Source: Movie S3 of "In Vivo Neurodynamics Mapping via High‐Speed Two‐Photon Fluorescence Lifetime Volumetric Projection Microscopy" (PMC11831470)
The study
The authors build a fast two-photon lifetime microscope, using an elongated Bessel-beam focus and deep-learning image enhancement, and test it on cultured cells and on living zebrafish and mouse brains.

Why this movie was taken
It tests imaging of microglia in a living, anaesthetised Tg(pu1: eGFP) zebrafish larva (4 days post-fertilization per the figure legend) after thermal brain injury by an 800 nm femtosecond laser (40 mW, 5 min). Microglia express eGFP. Left: fluorescence intensity (grey). Right: fluorescence lifetime, colour-coded from 0 (blue) to 4 ns (red); lifetime can report the local environment of the eGFP. Each image is a 2D projection of a volume about 35 µm deep. Red and blue arrowheads mark the region of interest. One image every 5 s for about 250 s; printed clock is min:s. Scale bar 100 µm.

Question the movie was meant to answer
How do the position, shape and fluorescence lifetime of microglia behave over minutes after a laser injury?

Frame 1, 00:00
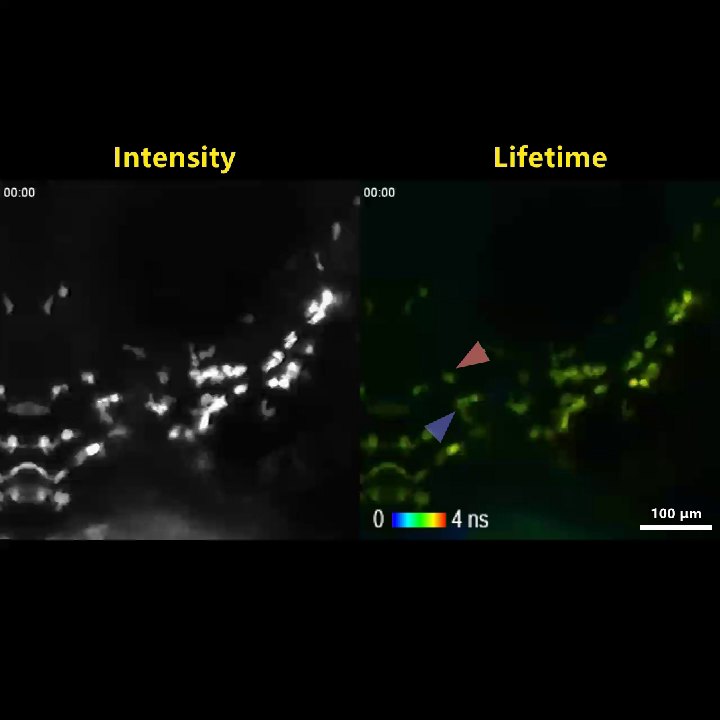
Microglia are the brain's resident macrophages. In zebrafish larvae they arise from myeloid precursors that enter the brain over the first days of life, and they survey it with motile processes and engulf dying neurons. The pu1 promoter is active across the myeloid lineage, so some of these eGFP cells could be macrophages or other leukocytes.

This larva is probably the uninjured control, not the injured fish. The paper says its control shows small-scale movements with constant lifetime, and its injury movie shows motion trajectories; a companion movie carries drawn tracks and cells that crawl over 100 µm. I therefore read these cells as resting microglia at work, though the fish is not labelled.

The labelled cells are crowded into an oblique band; mirror-image pairs at one edge are scan fold-over rather than separate cells. Many are compact, while some are elongated or have short extensions. The red arrowhead marks a small, rounded cell, and the blue one a bent, lobed cell or touching cells with a tail.

Lifetimes sit mostly around 2.5–2.7 ns, ordinary for eGFP. Lifetime depends little on eGFP amount, so a later shift could report changed pH, refractive index or crowding around the fluorophore, though not activation by itself.

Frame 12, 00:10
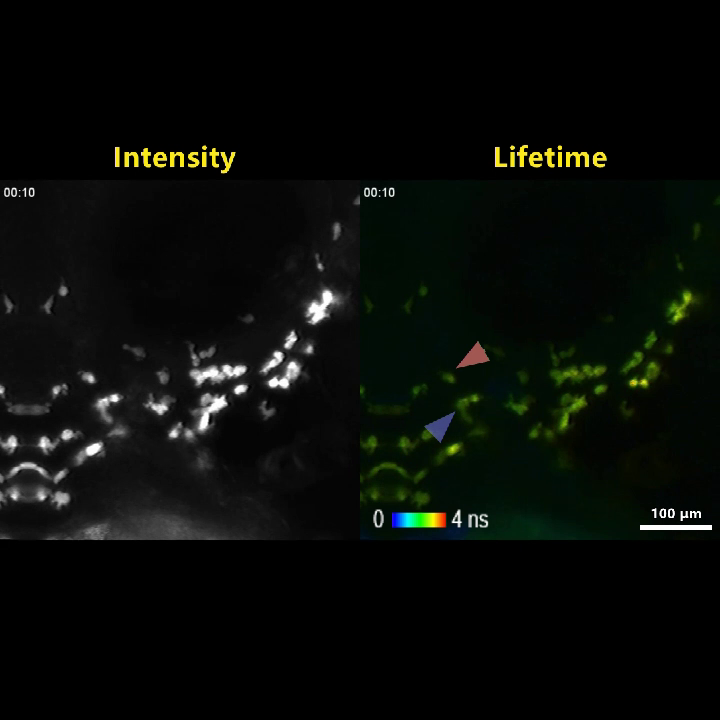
The microglia hold their positions and shapes over these ten seconds. The rounded cell at the red arrowhead and the bent, tailed one at the blue arrowhead stay in place, and the crowded band keeps its arrangement. Outlines look crisper than in the opening image, but this sharpening occurs across the whole field, so it should not be read as cells extending processes.

Stillness this brief does not mean the cells are inactive. In zebrafish larvae, thick microglial branches extend at about 6 µm per minute and thin filopodia at about 12 (PMC9674339), so ten seconds would bring only one or two micrometres of movement, about the size of one pixel here. Signalling inside the cells could be under way, but eGFP would not show it.

Lifetimes also stay around 2.5–2.7 ns, with the same modest differences between cells, so the eGFP's surroundings show no detectable change. This stable stretch serves as a short-term reference for later shifts.

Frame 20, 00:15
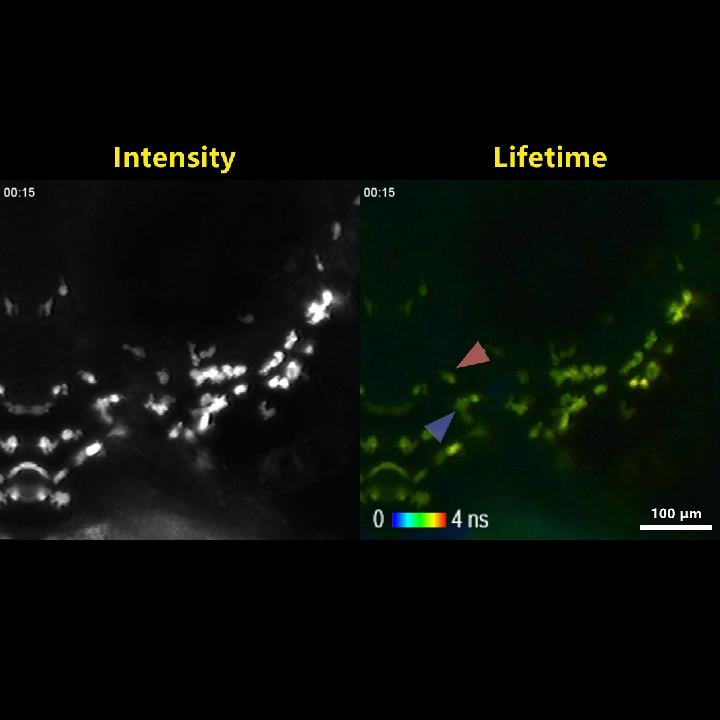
The microglia again hold position and shape over these five seconds: the rounded cell at the red arrowhead, the bent, tailed one at the blue arrowhead and the crowded band all stay as they were. At the speeds expected for these cells, that is too short a time to tell one kind of activity from another.

What has persisted is a difference between cells. Two small, rounded, touching bodies within the band keep a longer lifetime, about 3.0 ns, than most of their neighbours. Because it repeats at the same place, it is unlikely to be photon noise. Brighter cells here tend to read slightly longer, but other cells at the top of the display range read only about 2.6–2.8 ns, so brightness probably explains part of the difference and not all of it. Acidic surroundings, as in phagosomes, shorten eGFP lifetime (PMC5238435), so acidity is a poor explanation. A lower local refractive index or some added autofluorescence is possible. The faint lifetime change in the surrounding tissue is field-wide and near background, so probably not cellular.

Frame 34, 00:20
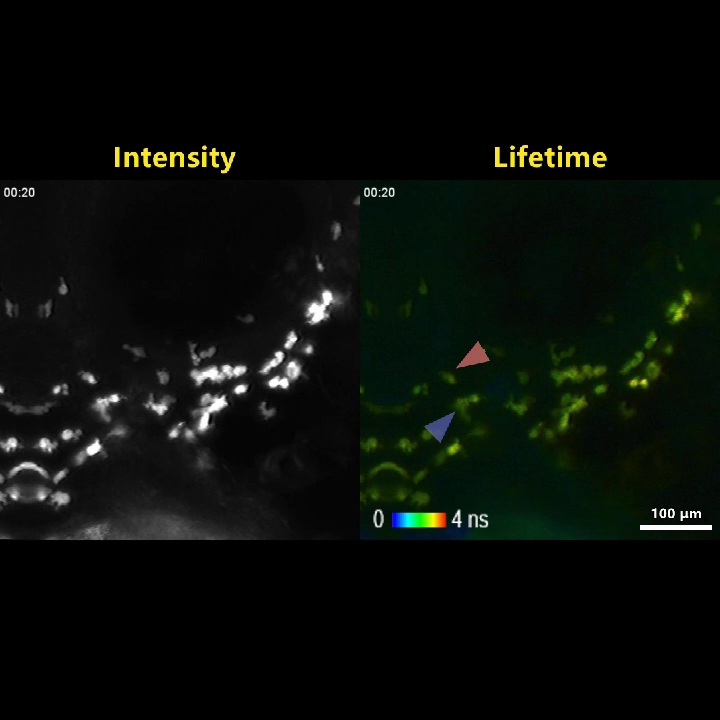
The microglia stay in place, but the red-arrowhead cell begins to change shape: from a rounded outline it draws out obliquely toward a tapered end, without its body moving. The bright cell in the chain beyond the blue-arrowhead cell also shows a first hint of a tip on one side. Local cytoskeletal remodelling is the likely cause, since the other cells and the surrounding tissue do not shift.

One of the two touching, long-lifetime bodies now reads slightly longer at its centre, while its partner hardly differs. This rests on a single new lifetime image and covers only a few pixels, so it could be fitting noise.

Just beside this pair, a larger rounded cell has a dimmer centre ringed by eGFP in both images. Free eGFP usually enters the nucleus, so the dim centre is perhaps a vacuole that excludes it. Zebrafish microglia are known to carry large phagocytic vacuoles from clearing dying neurons during normal development, which would fit a healthy larva.

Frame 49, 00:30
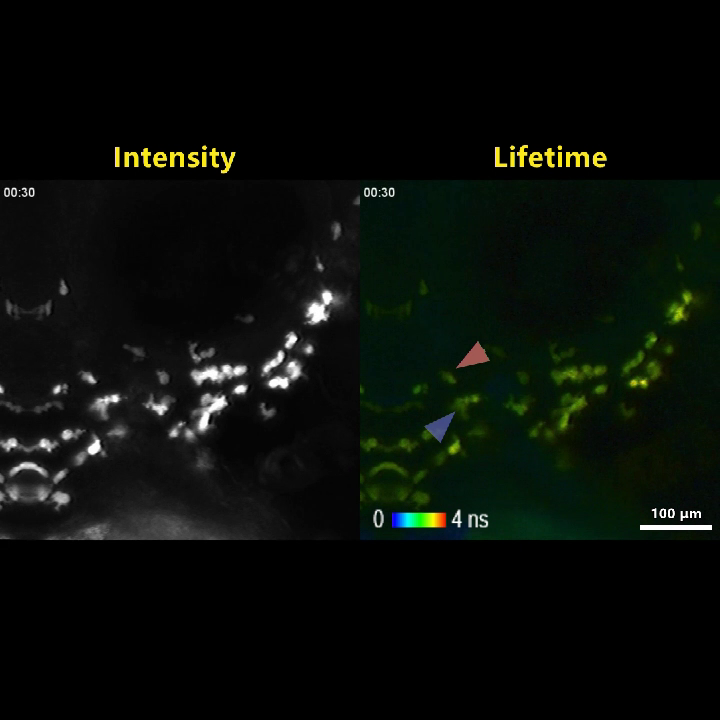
The bright cell in the chain just beyond the blue-arrowhead cell is extending a protrusion. A pointed tip seen by 00:25 is a little longer at 00:30, so it has now grown over successive images by several micrometres, while the cell's dimmer tail stays put. Neighbouring bodies hold still and the tissue does not shift, so whole-brain drift is not the cause. Actin-driven growth is likely, but the apparent rate, roughly 25 µm per minute, is about twice that reported for zebrafish microglial filopodia (PMC9674339). Slight tilting through the projected depth, or a faster leukocyte, could explain the excess.

The red-arrowhead cell keeps its drawn-out form. The mirror-image structures join at their midline, changing symmetrically on both sides, as scan fold-over would do, rather than cells fusing.

The touching pair keeps its longer lifetime without clear further lengthening, so the slight rise at 00:20 is not a trend. The neighbouring cell's dim centre is less distinct now, weakening the vacuole reading.

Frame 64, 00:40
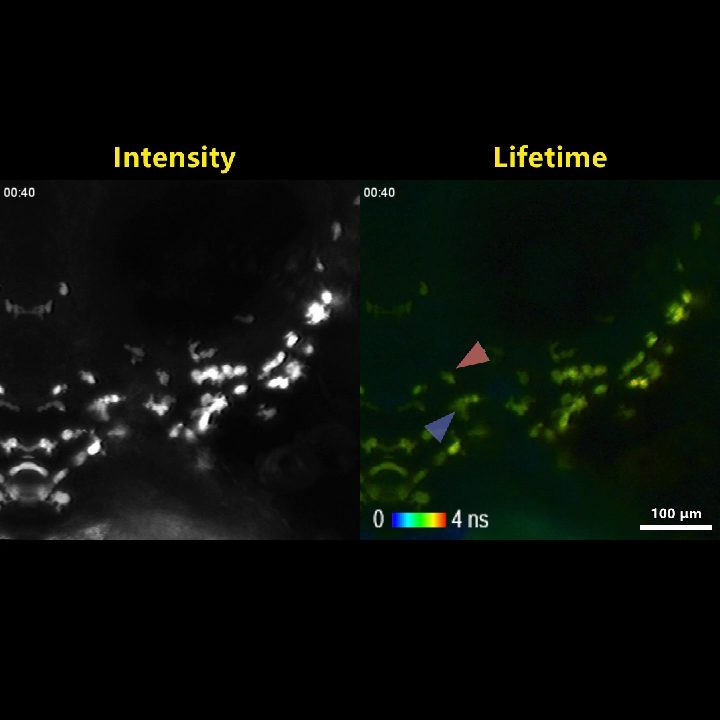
The protrusion from the bright chain cell keeps growing. Its tip advances about 7 µm between 00:30 and 00:40, to roughly 15 µm in all, and labelled cytoplasm gathers in it while the body dims slightly. Body and tail hold position, so the cell is extending a branch and not yet migrating. The overall rate of about 30 µm per minute exceeds published microglial filopodia (about 12 µm per minute, PMC9674339), so part of the branch may have moved into the imaged depth.

A second cell also extends: the dim, isolated cell beyond the red-arrowhead cell gains a distinct lower lobe by 00:40. The two cells are far apart and show no shared direction, which fits independent probing, typical of microglia in healthy brain. The bent cell at the blue arrowhead has spread a dim skirt along its outer side, while the crowded band stays put.

The mirror-image structures separate again at their midline, a reversible, symmetric change that fits scan fold-over.

The touching pair remains near 3 ns and other cells keep their usual values, so these shape changes come without a detectable lifetime shift.

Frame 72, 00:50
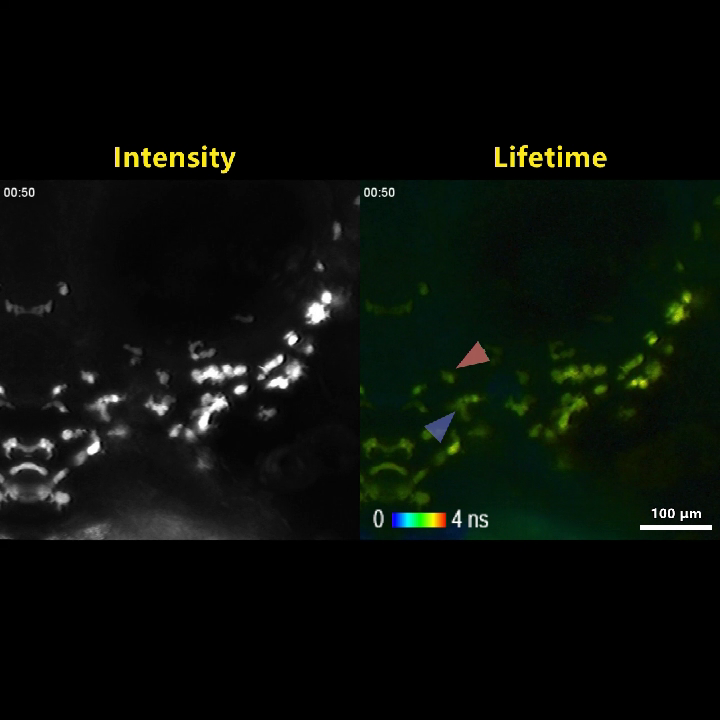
The dim, isolated cell beyond the red-arrowhead cell is starting to shift its mass. The lobe it grew by 00:40 fills with eGFP, and its centre has now moved about 5 µm from the starting place, toward that lobe, with no loss of labelled area. This looks like a cell pouring cytoplasm into a new branch, probably by actin growth in front and contraction behind, though movement within the projected depth could contribute.

Other changes are smaller. A dim cell just above the upper row of the band curls into a C-shaped hook. In the upper part of the band, an elongated bright cell sends ragged extensions toward the row. The protrusion of the bright chain cell, which grew until about 00:40, holds its length. The red-arrowhead cell relaxes back to a compact form.

These changes share no direction, as expected of surveillance by separate cells. Lifetimes remain steady, including the longer value in the touching pair, so reshaping proceeds without a detectable change around eGFP.

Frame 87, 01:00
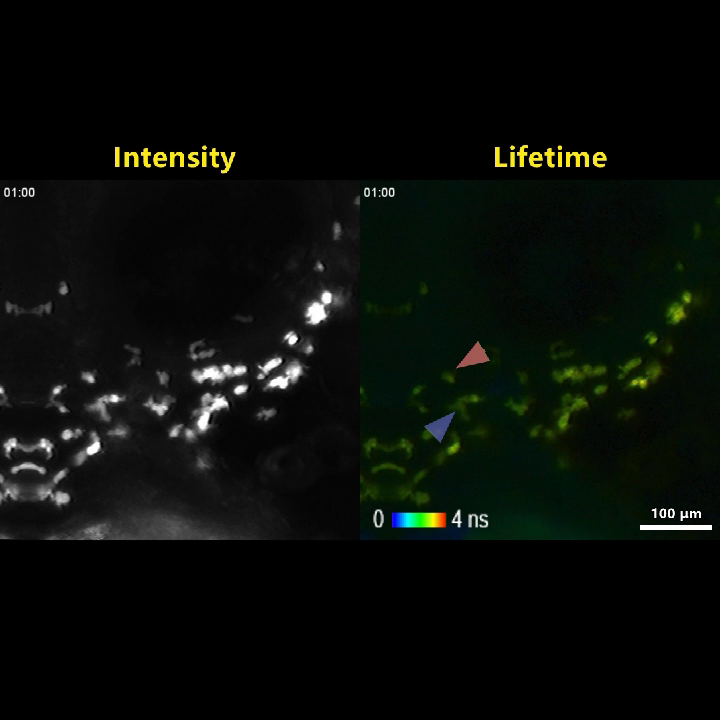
Most microglia stay anchored through the first minute, but two have begun to travel. The dim, isolated cell beyond the red-arrowhead cell is now about 7 µm from where it began, carrying its mass into the new lower lobe while its upper arm remains. In the upper part of the band, an elongated bright cell has slid about 7 µm toward the upper row, led by ragged extensions. Stationary neighbours, including the red-arrowhead cell, have moved less than 1 µm, so this is not brain drift.

Extending a branch and then moving the body into it is an ordinary way for amoeboid cells to crawl, and zebrafish microglia do so without injury, some averaging 1.5 µm per minute (PMC4553390). These two are faster, so they could be another myeloid cell type.

The cells look dimmer in the lifetime panel by 01:00, yet their lifetimes remain around 2.5–2.7 ns and the touching pair still reads longer. Because the dimming is field-wide and the intensity panel shows no matching drop, it is better read as a signal or display change than as altered eGFP surroundings.

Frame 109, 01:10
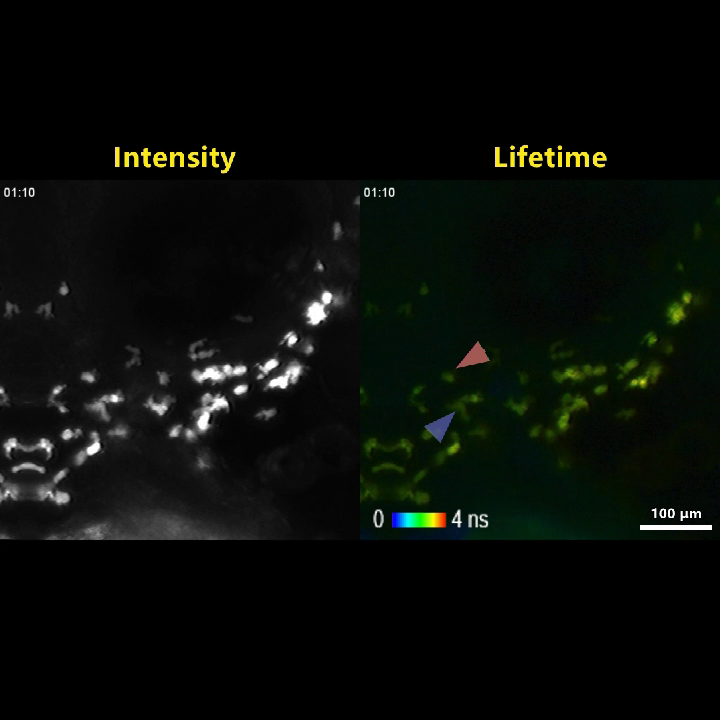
Several microglia are now remodelling at once. In the upper stretch of the band, just below its brightest cluster, a rounded cell that already carried a narrow strip along one side lengthens it into a curved tail by 01:05 and keeps it at 01:10, while its body stays put. At the blue arrowhead, the bent cell begins to raise a process from its bright end by 01:10. The isolated cell and the elongated band cell keep travelling, to about 9–10 µm from their starting places. Actin-driven protrusion is the likely engine, though a fold tilting within the projected depth could look similar.

The upper mirror-image structure fades at its midline by 01:05 and is open by 01:10, while the lower joined arc hardly changes. A shift of the whole scan is therefore less likely, and one dim cell's thin process may be withdrawing or leaving the imaged depth. Distances are distorted near a scan fold, so its speed cannot be judged.

Lifetimes remain around 2.5–2.7 ns in the cells, including the longer value in the touching pair, so none of this is accompanied by a detectable shift around eGFP.

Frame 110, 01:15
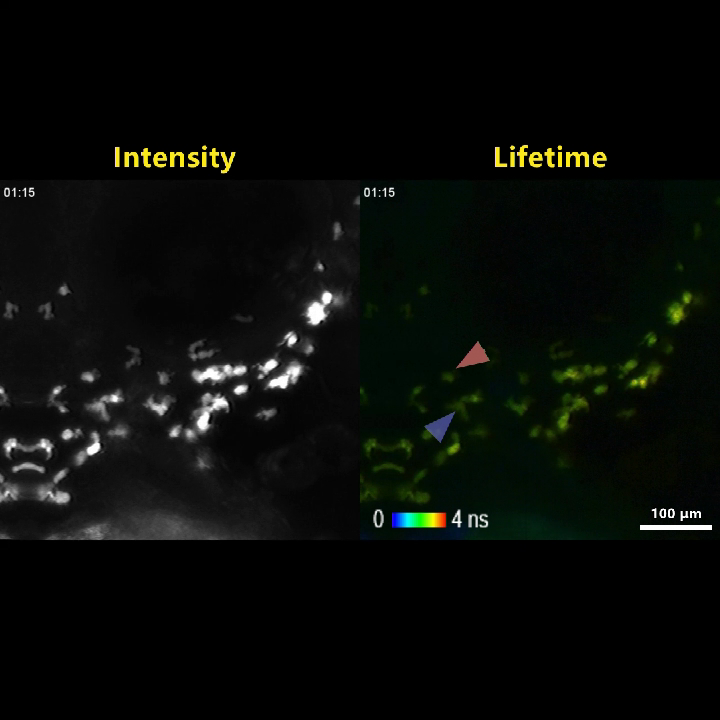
The blue-arrowhead cell continues to push out the process it began at 01:10: by 01:15 it rises more clearly from the bright end, while the rest of the cell keeps its place. The red-arrowhead cell gains a dim lobe on one side. Both are small, local protrusions, probably driven by actin, in cells whose bodies do not move.

One dim cell near the scan fold goes the other way. Its inward arm, which had parted from its mirror image by 01:10, is slightly shorter at 01:15 while the rest of the cell stays put. Because the change continues in the same direction and the lower joined arc does not follow it, a process being withdrawn is somewhat more likely than scan jitter, though tilting out of the imaged depth remains possible. Extension in some cells and retraction in others is what ordinary surveillance looks like.

Lifetimes in the cells stay around 2.5–2.7 ns. The surrounding tissue reads darker in the lifetime panel, but across the field, so this is background rather than a cellular response.

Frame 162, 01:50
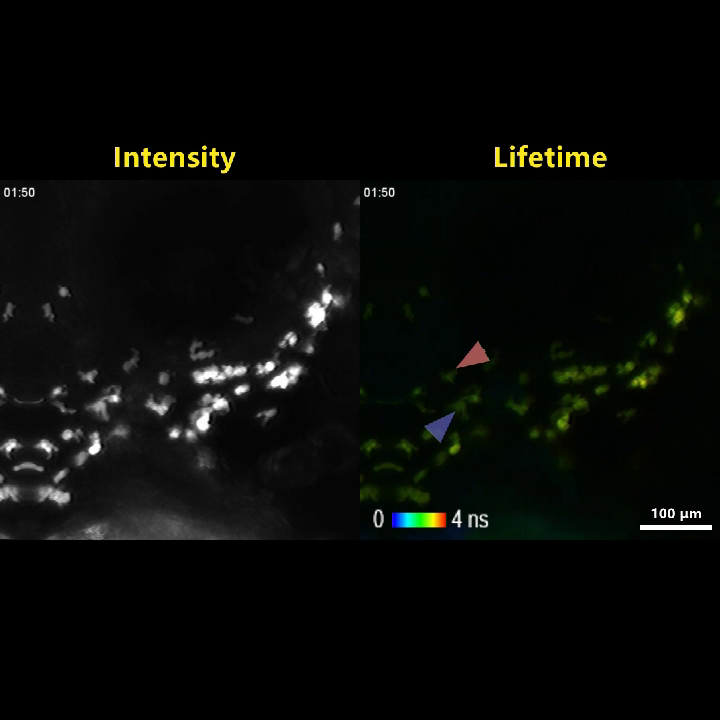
The blue-arrowhead cell is bending its new process into a loop. The process that rose from its bright end at 01:15 curls back, and by 01:45–01:50 it encloses a dim, roughly round space several micrometres across. It could be a phagocytic cup forming around unlabelled cargo, since zebrafish microglia form about ten such cups an hour in normal development (PMC9674339), but nothing here labels cargo, and a curled process is possible.

Other cells remodel in different directions. The red-arrowhead cell raises an arm by 01:25 and becomes angular by 01:50 without its body travelling. The isolated cell draws in its upper arm and is about 18 µm from its start, and the elongated band cell rounds up about 15 µm along its path.

Near the scan fold, the bright paired structure loses its thin midline bridge and the dim cell's inward arm has largely gone, whereas a cell between them gains a fine strand reaching the fold. These may be separate retractions and extensions, but mirrored strands must not be counted as contacts between cells.

Cell lifetimes stay near 2.5–2.7 ns, so reshaping brings no clear change around eGFP.

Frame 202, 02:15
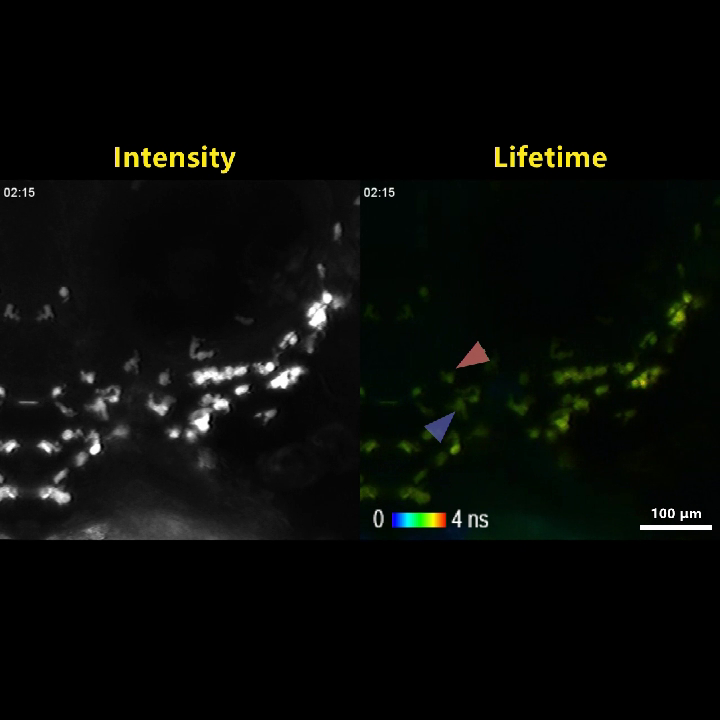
The loop on the blue-arrowhead cell closes into a clear ring, still enclosing a dim space roughly 8–10 µm across, while the bright spot at its base dims and the rest of the cell spreads as a fan below. A ring held for half a minute is more than a passing curl and suits a phagocytic cup, but without a cargo label this stays a guess.

Elsewhere, cells draw in. The red-arrowhead cell becomes more compact, losing some of its angular projections. The isolated cell beyond it pulls in its upper arm and gathers at its lower end, about 19 µm from where it began, so it has moved its whole body and not merely reshaped. The dim C-shaped cell above the band's upper row shortens its upper curl into an L. Myosin-driven contraction probably draws in these rears, though tilting through the imaged depth remains possible.

Near the scan fold, the lower arc shrinks steadily and is gone by 02:15, the fine strand shortens to a bar, and the uppermost mirrored pair draws closer together. Such shared timing suggests a slight drift or scan-width change, magnified at the fold, so separate cell movements there are less certain.

Lifetimes remain around 2.5–2.7 ns.

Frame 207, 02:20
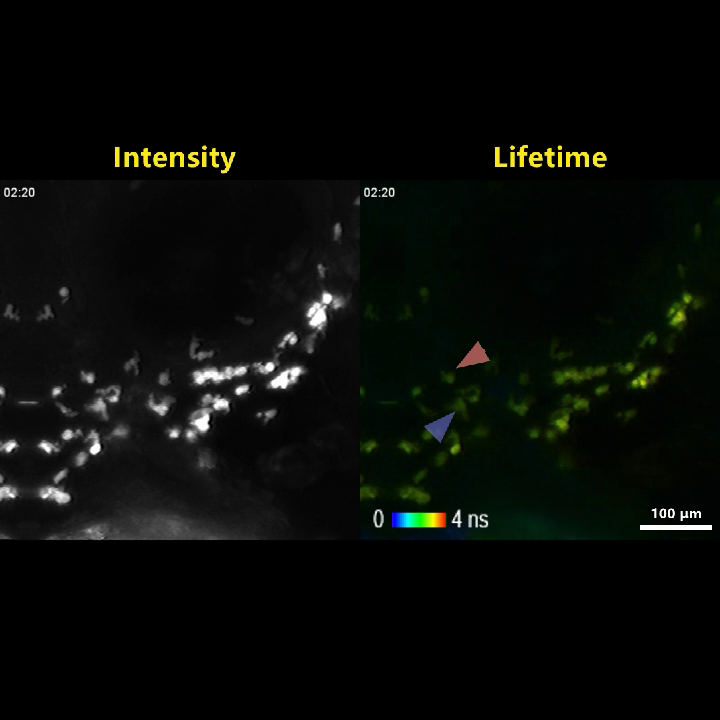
The microglia pause at this timescale: no cell body travels, and no edge clearly advances or retracts over these five seconds. The red-arrowhead cell stays compact and the hooked cell beside the band keeps its L-shape, so the drawing-in seen by 02:15 has neither reversed nor clearly continued. That persistence makes noise a less likely cause, but it cannot separate real contraction, probably driven by actin and myosin, from cells that tilted within the imaged depth and stayed there. The short bar at the scan fold also holds, so any drift there has slowed or stopped for now.

The touching pair still reads longer than most neighbours. Its longest-lifetime spot looks slightly shorter at 02:20, but this is no larger than the flicker within the pair, so it does not show a change around eGFP. Other cells stay around 2–3 ns, again with no visible recruitment.

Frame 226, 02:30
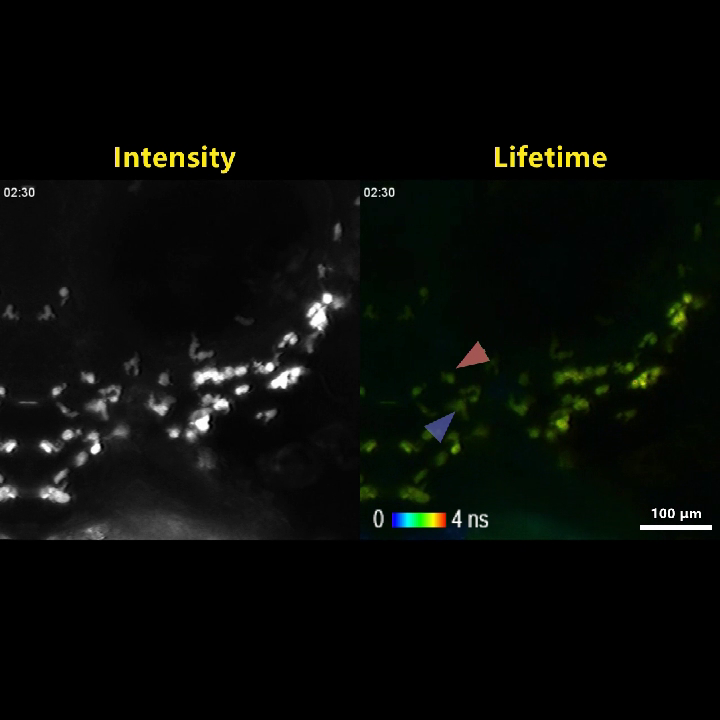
The microglia hold their new shapes over these ten seconds. The ring on the blue-arrowhead cell stays closed around its dim centre, now for about three quarters of a minute, and its link to the fan-shaped part below grows thin, so the marked structure may be two touching cells rather than one. If the ring is a phagocytic cup, this is longer than a momentary touch, but no cargo is visible.

The red-arrowhead cell stays compact. The L-shaped cell above the band keeps its form, with an upper arm that perhaps tapers slightly more. The bright body that has slid to the band's upper row keeps its ragged front facing the row and does not advance. Such pauses between bouts of movement suit a balance between actin assembly and myosin-driven tension.

Near the scan fold, the uppermost mirrored pair moves slightly apart again, partly reversing its earlier approach. This suits small drift or a shape change exaggerated by the fold better than directed migration.

Lifetimes remain around 2.5–2.7 ns, with no detectable change around eGFP.

